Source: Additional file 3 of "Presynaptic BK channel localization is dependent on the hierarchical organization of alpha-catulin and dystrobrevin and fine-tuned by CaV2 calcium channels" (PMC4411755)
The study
The authors use worm genetics, fluorescence imaging of motor neurons and locomotion tests to ask how the BK channel SLO-1 is placed at presynaptic terminals, and whether it is functionally linked to the calcium channel UNC-2.

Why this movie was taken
It belongs to the locomotion test of gain-of-function (gf) mutants. Age-matched adult hermaphrodites (30 h after the L4 stage), about 12 to 15 per genotype, crawl without food on one agar plate inside three copper rings (dark circles). Top ring: unc-2(gf). Lower left: slo-1(gf). Lower right: slo-1(gf);unc-2(gf) double mutant. There is no wild-type ring. Greyscale view through a dissecting microscope, with no fluorescent marker; the handwriting is on the plate. The methods give one image every 500 ms for 2 min; the movie is accelerated 10 times, has 120 frames, and its exact frame interval is not stated. No clock or scale bar.

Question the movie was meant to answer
How does the movement of worms carrying both mutations compare with that of worms carrying each mutation alone?

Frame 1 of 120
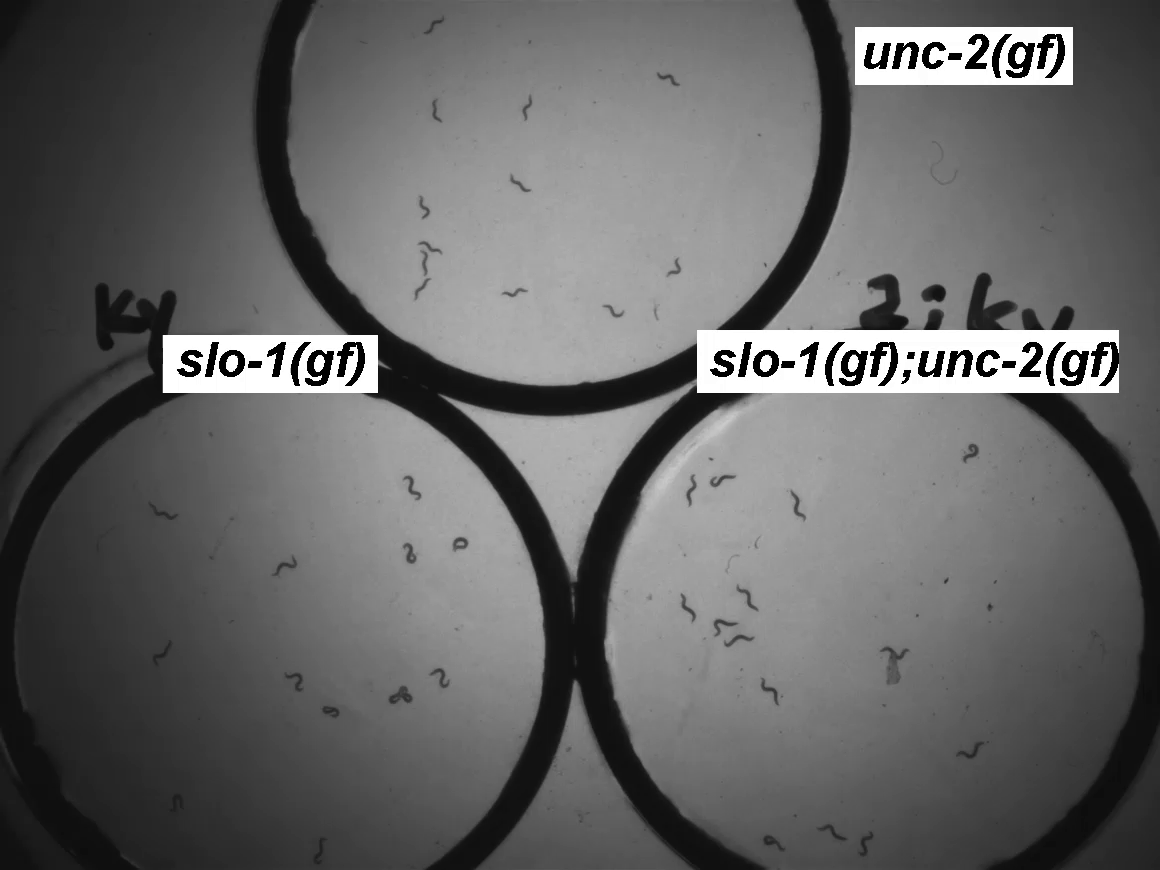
Each worm crawls by passing a bending wave along its body: cholinergic motor neurons contract muscle on one side while GABAergic motor neurons relax the opposite side. At their terminals, depolarization opens the CaV2 channel UNC-2, and the entering calcium triggers vesicle release. The BK channel SLO-1, opened by calcium and depolarization together, lets potassium out, repolarizing the terminal and limiting further calcium entry and release. In other work, a slo-1(gf) strain is sluggish, with a smaller and briefer evoked response at its neuromuscular junctions (PMC5295816), whereas an unc-2(gf) strain crawls faster but reverses about six times as often as wild type (PMC6713474). The double mutant asks which effect prevails, or whether they offset each other; extra calcium could restore release, but could also recruit still more SLO-1.

In this frame, the unc-2(gf) adults mostly hold shallow, regular S-shapes, consistent with an ordered alternation of dorsal and ventral contraction. Several slo-1(gf) worms are instead tightly hooked or looped, suggesting that bending is less well balanced along the body, although a turning worm can look the same. Most double mutants are extended in waves like unc-2(gf), with only a few curled, a first hint of partial rescue. Posture in one frame cannot reveal speed, and without wild type the comparison is only among mutants.

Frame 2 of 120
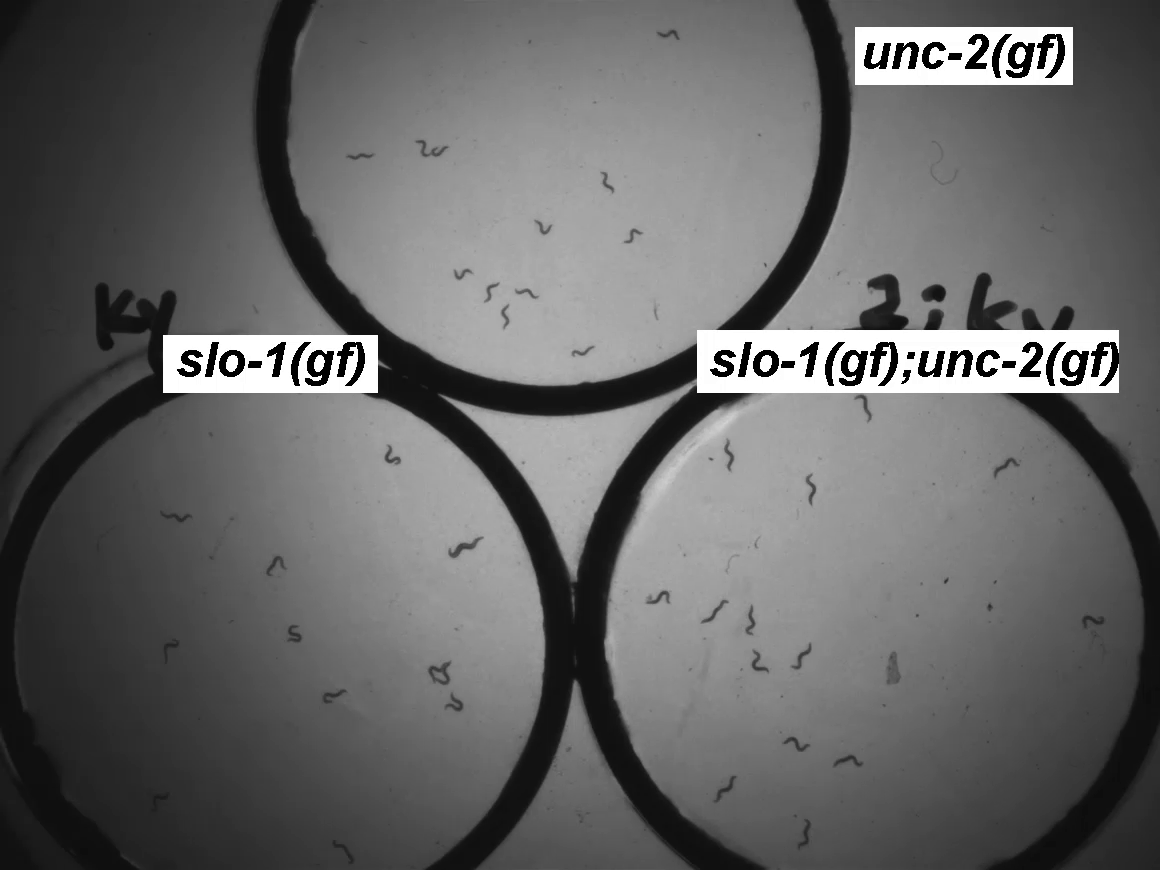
The worms cannot have crawled from the first frame into this one, so no speed can be read from the change. Nearly every unc-2(gf) worm and many double mutants occupy new places, some several body lengths away, and almost every posture differs. In other work even fast unc-2(gf) adults cover only about 0.16 body lengths per second (PMC6713474), far too little for one recording step, so the sequence is broken here by a gap of unknown length and direction.

The gap still says something about ranging. About three-quarters of the slo-1(gf) worms lie within a body length of a place occupied in the other frame, against about half of the double mutants and almost none of the unc-2(gf) worms. Whichever way time runs, overactive SLO-1 goes with worms that stay put, probably because shortened depolarization releases too little transmitter for sustained propulsion, and added UNC-2 activity goes with wider dispersal. Individuals cannot be matched across the gap, so a neighbour may stand in for the original worm. For the same reason, the tight slo-1(gf) loops cannot be said to have opened, and their meaning stays undecided.

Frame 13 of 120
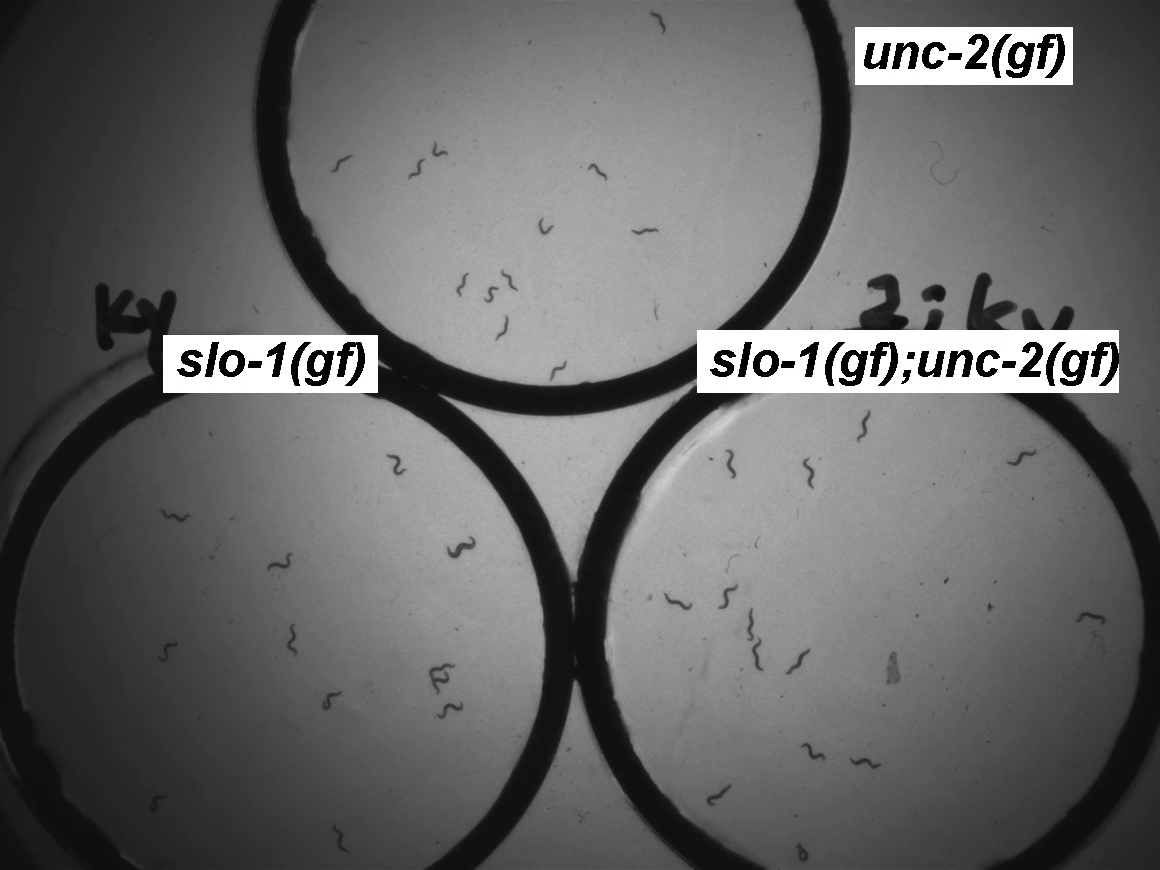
The double mutants now advance in smooth, directed crawls, while slo-1(gf) worms keep re-bending almost in place. Individuals can be followed here: the double mutants progress by about a third of a body length on average, the best by half, whereas slo-1(gf) worms average about half of that, even as their hooks and S-shapes change. The slo-1(gf) circuit therefore still generates bends but propagates them poorly into thrust, as expected if overactive SLO-1 shortens terminal depolarization and weakens release. Added UNC-2 calcium entry probably restores enough release to drive propulsion.

The unc-2(gf) worms are the quickest, moving about twice as many body lengths per frame as the double mutants, but their gain is uneven: some travel nearly a body length, others flex, turn or double back with little net gain. One of them and one double mutant coil and reopen, consistent with sharp turns, so low displacement need not mean weak release. Because worms can be tracked through this interval, the rescue rests on observed movement.

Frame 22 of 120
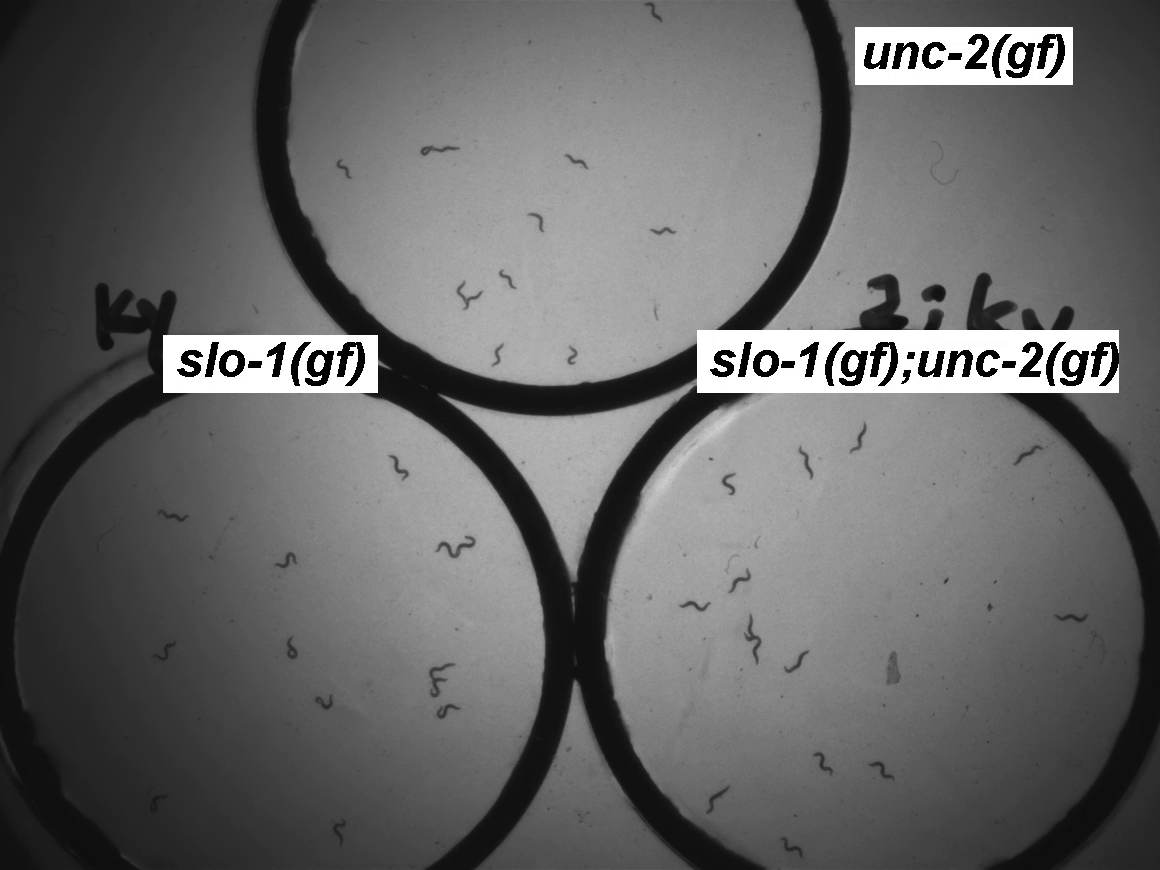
The slo-1(gf) circuit still bends the body but hardly moves it: most worms shift by only a small fraction of a body length, while one closes into a loop without travelling. Muscle contraction therefore persists, and the deficit is more likely in how strongly or how coordinately motor neurons drive successive segments. Shortened depolarization at overactive SLO-1 terminals would produce this, though posture cannot show it directly.

Several double mutants again travel about half a body length, consistent with UNC-2 calcium entry offsetting the SLO-1 brake. Others, including a touching pair and its neighbour, scarcely move, so rescue looks variable between worms even though those that crawl do so smoothly.

The fastest unc-2(gf) worms cover nearly a body length. One near the ring curls tightly, then reopens and moves inward, probably an omega-type turn; copper is aversive to C. elegans. Such sensory-driven turns cut net travel without implying weak neuromuscular output.

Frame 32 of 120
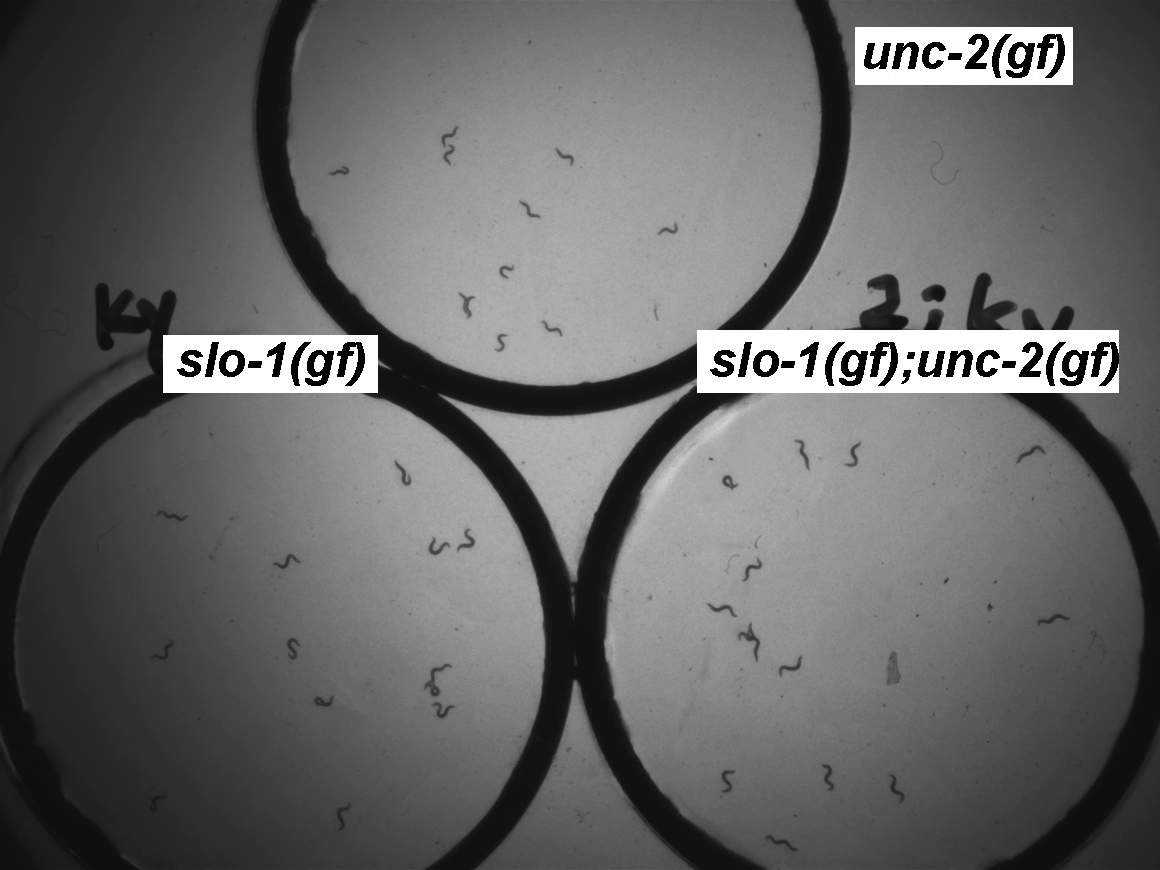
The slo-1(gf) motor circuit keeps cycling through bends without turning them into travel: the looped worm reopens into an S on the same spot, several neighbours barely move, and the two touching worms separate by only a small distance. One worm near the lower edge advances about two-fifths of a body length, so propulsion is reduced rather than abolished. Because the loop was not followed by a crawl away, it was probably an exaggerated local bend rather than a completed reorientation turn, a guess that fits wave drive failing to spread in order along the body.

About a third of the double mutants advance half a body length or more. Another tightens into a coil and stays there, and the touching pair still holds its place. Their typical net shift, about two-fifths of a body length, now equals that of unc-2(gf), but by a different style of crawling. The unc-2(gf) worms move faster from frame to frame, and several double back along their own track, so much of their motion cancels; one still covers more than a body length. Added UNC-2 calcium entry thus appears to outweigh the SLO-1 brake on propulsion, while overactive SLO-1 may still curb the frequent reversals expected of raised UNC-2 activity.

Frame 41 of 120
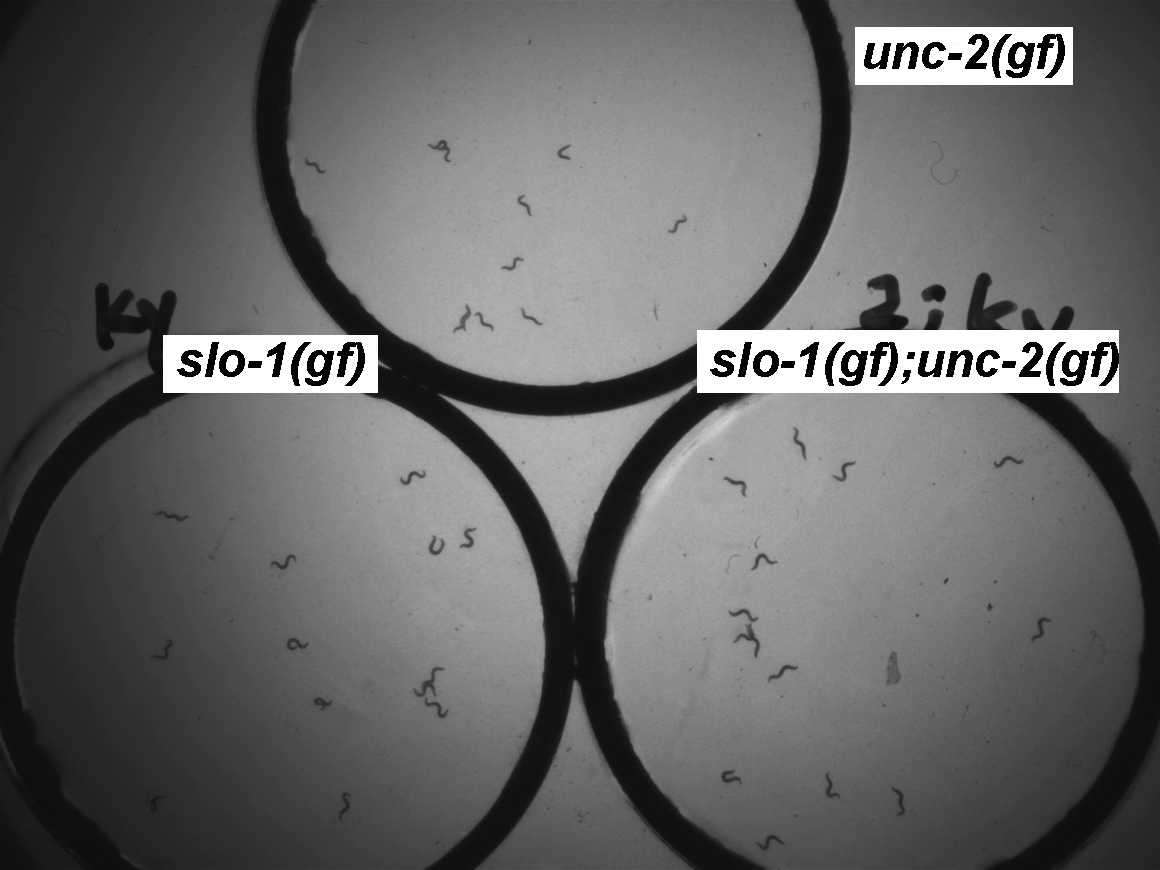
The double mutants can bend deeply and then return to propulsive waves. The coiled worm in the upper part of their ring stays curled at first, then opens into an extended S and starts to creep away; a lower one closes into a loop and is left as an open hook. The first coil was therefore probably a slow turn, not the lasting arrest the last note implied. Others shift by a quarter to a half of a body length, and one joins the stationary pair.

In slo-1(gf), the same kind of bending leads nowhere: one S re-forms a loop on the spot, a U tightens, and several worms barely change, although a lower one advances about a third of a body length. Bending muscles clearly work, so weak or poorly sequenced motor neuron output remains the likelier fault.

Some unc-2(gf) worms switch faster: one near the ring loops and reopens within a few frames, then crawls inward almost a body length, while others flex in place. The contrast supports UNC-2 calcium entry offsetting overactive SLO-1, but the movie does not measure release.

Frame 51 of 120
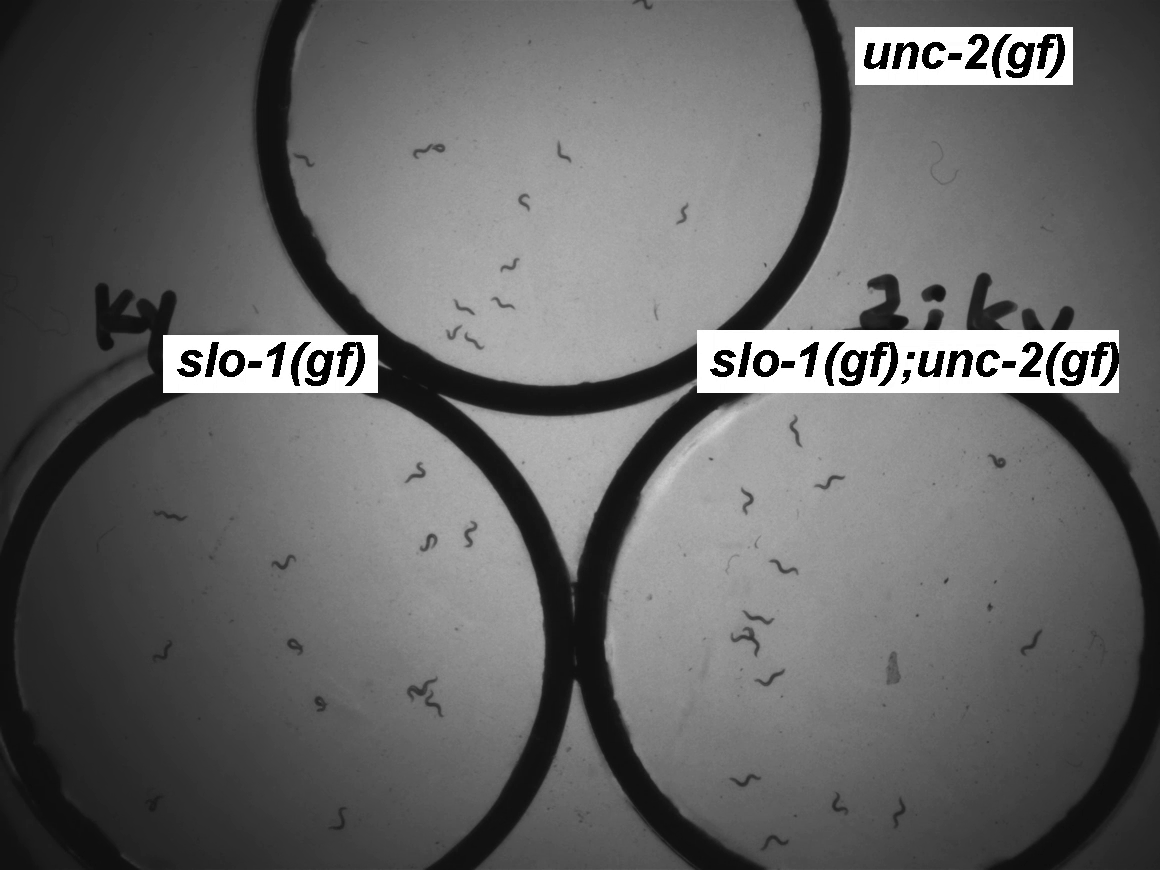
The double mutants turn bending into travel more consistently here, with about half of those tracked shifting by two-fifths to three-fifths of a body length. The worm left as an open hook straightens into a regular wave early on and crawls away, so it was finishing a turn; another, at the far side, now coils, while the touching pair stays put.

The slo-1(gf) worms are not inactive: one changes from U to S to a near-loop and back to an S, yet gains only a fraction of a body length. Only one, near the lower edge, moves nearly half a body length. Muscle can evidently contract and relax. In other work, crawling speed depends on SLO-1 in neurons, and restoring an SLO-1-trafficking protein in neurons, but not in muscle, brings back slo-1(gf) sluggishness (PMC5295816), so improvement through UNC-2, which acts mainly in neurons, favours a neuronal fault, probably weak release.

In unc-2(gf), a cluster breaks up and one worm covers about a body length, but others flex in place. The last note's fast switching is therefore not general.

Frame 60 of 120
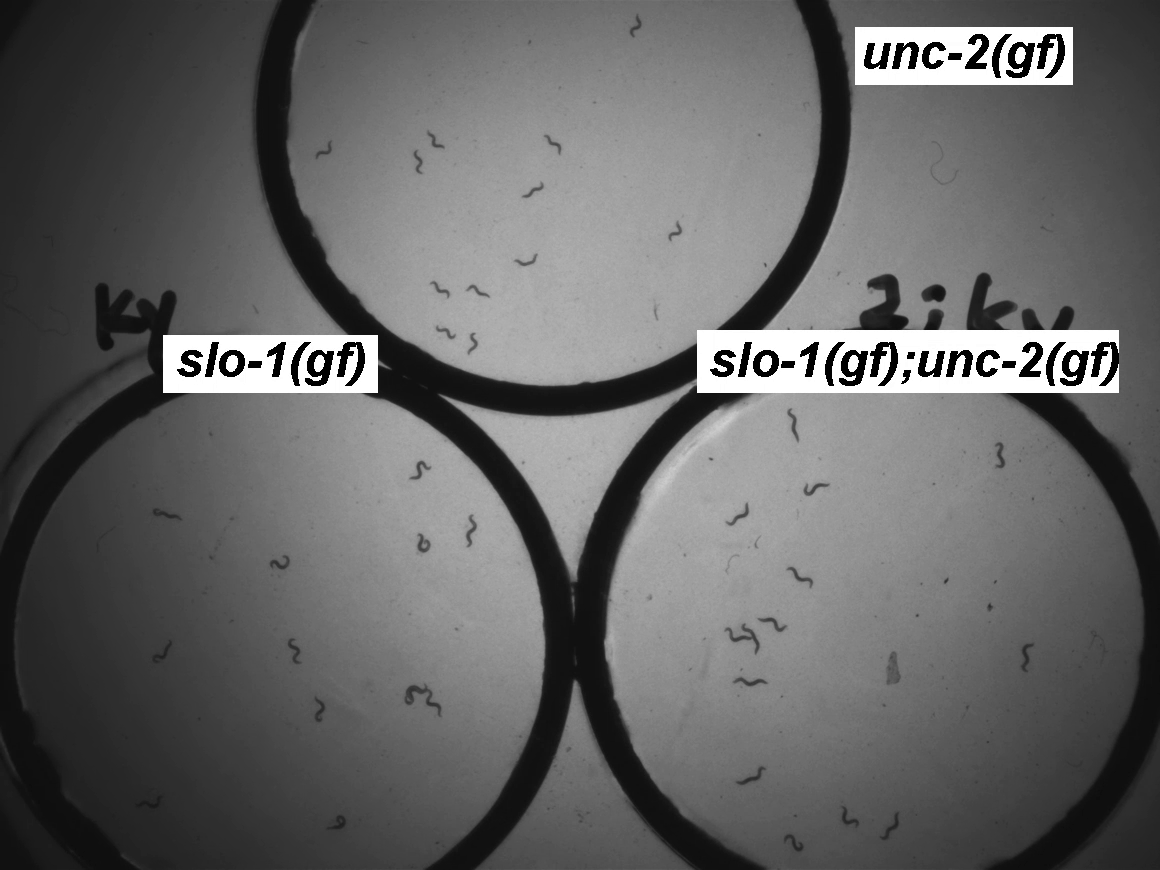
The slo-1(gf) motor circuit can both form and release deep bends, but still barely propels the body. Two looped worms open into S-shapes on the spot, while another closes its S into a loop and others curl more tightly at one end; almost all stay within a fraction of a body length. No worm locks in one posture, so muscle clearly relaxes as well as contracts. One guess is that overactive SLO-1 also curbs GABA release, weakening the inhibition that normally limits a bend; tension cannot be read here.

In the double mutants, the far-side coil opens into an S, and many worms gain two-fifths to half a body length, although the touching pair remains stalled. The unc-2(gf) worms do better: a tangled pair separates, several travel half a body length or more, and two advance nearly a full one, at well over one and a half times the double mutants' speed in body lengths per frame. UNC-2 gain of function therefore probably offsets the SLO-1 brake without erasing it.

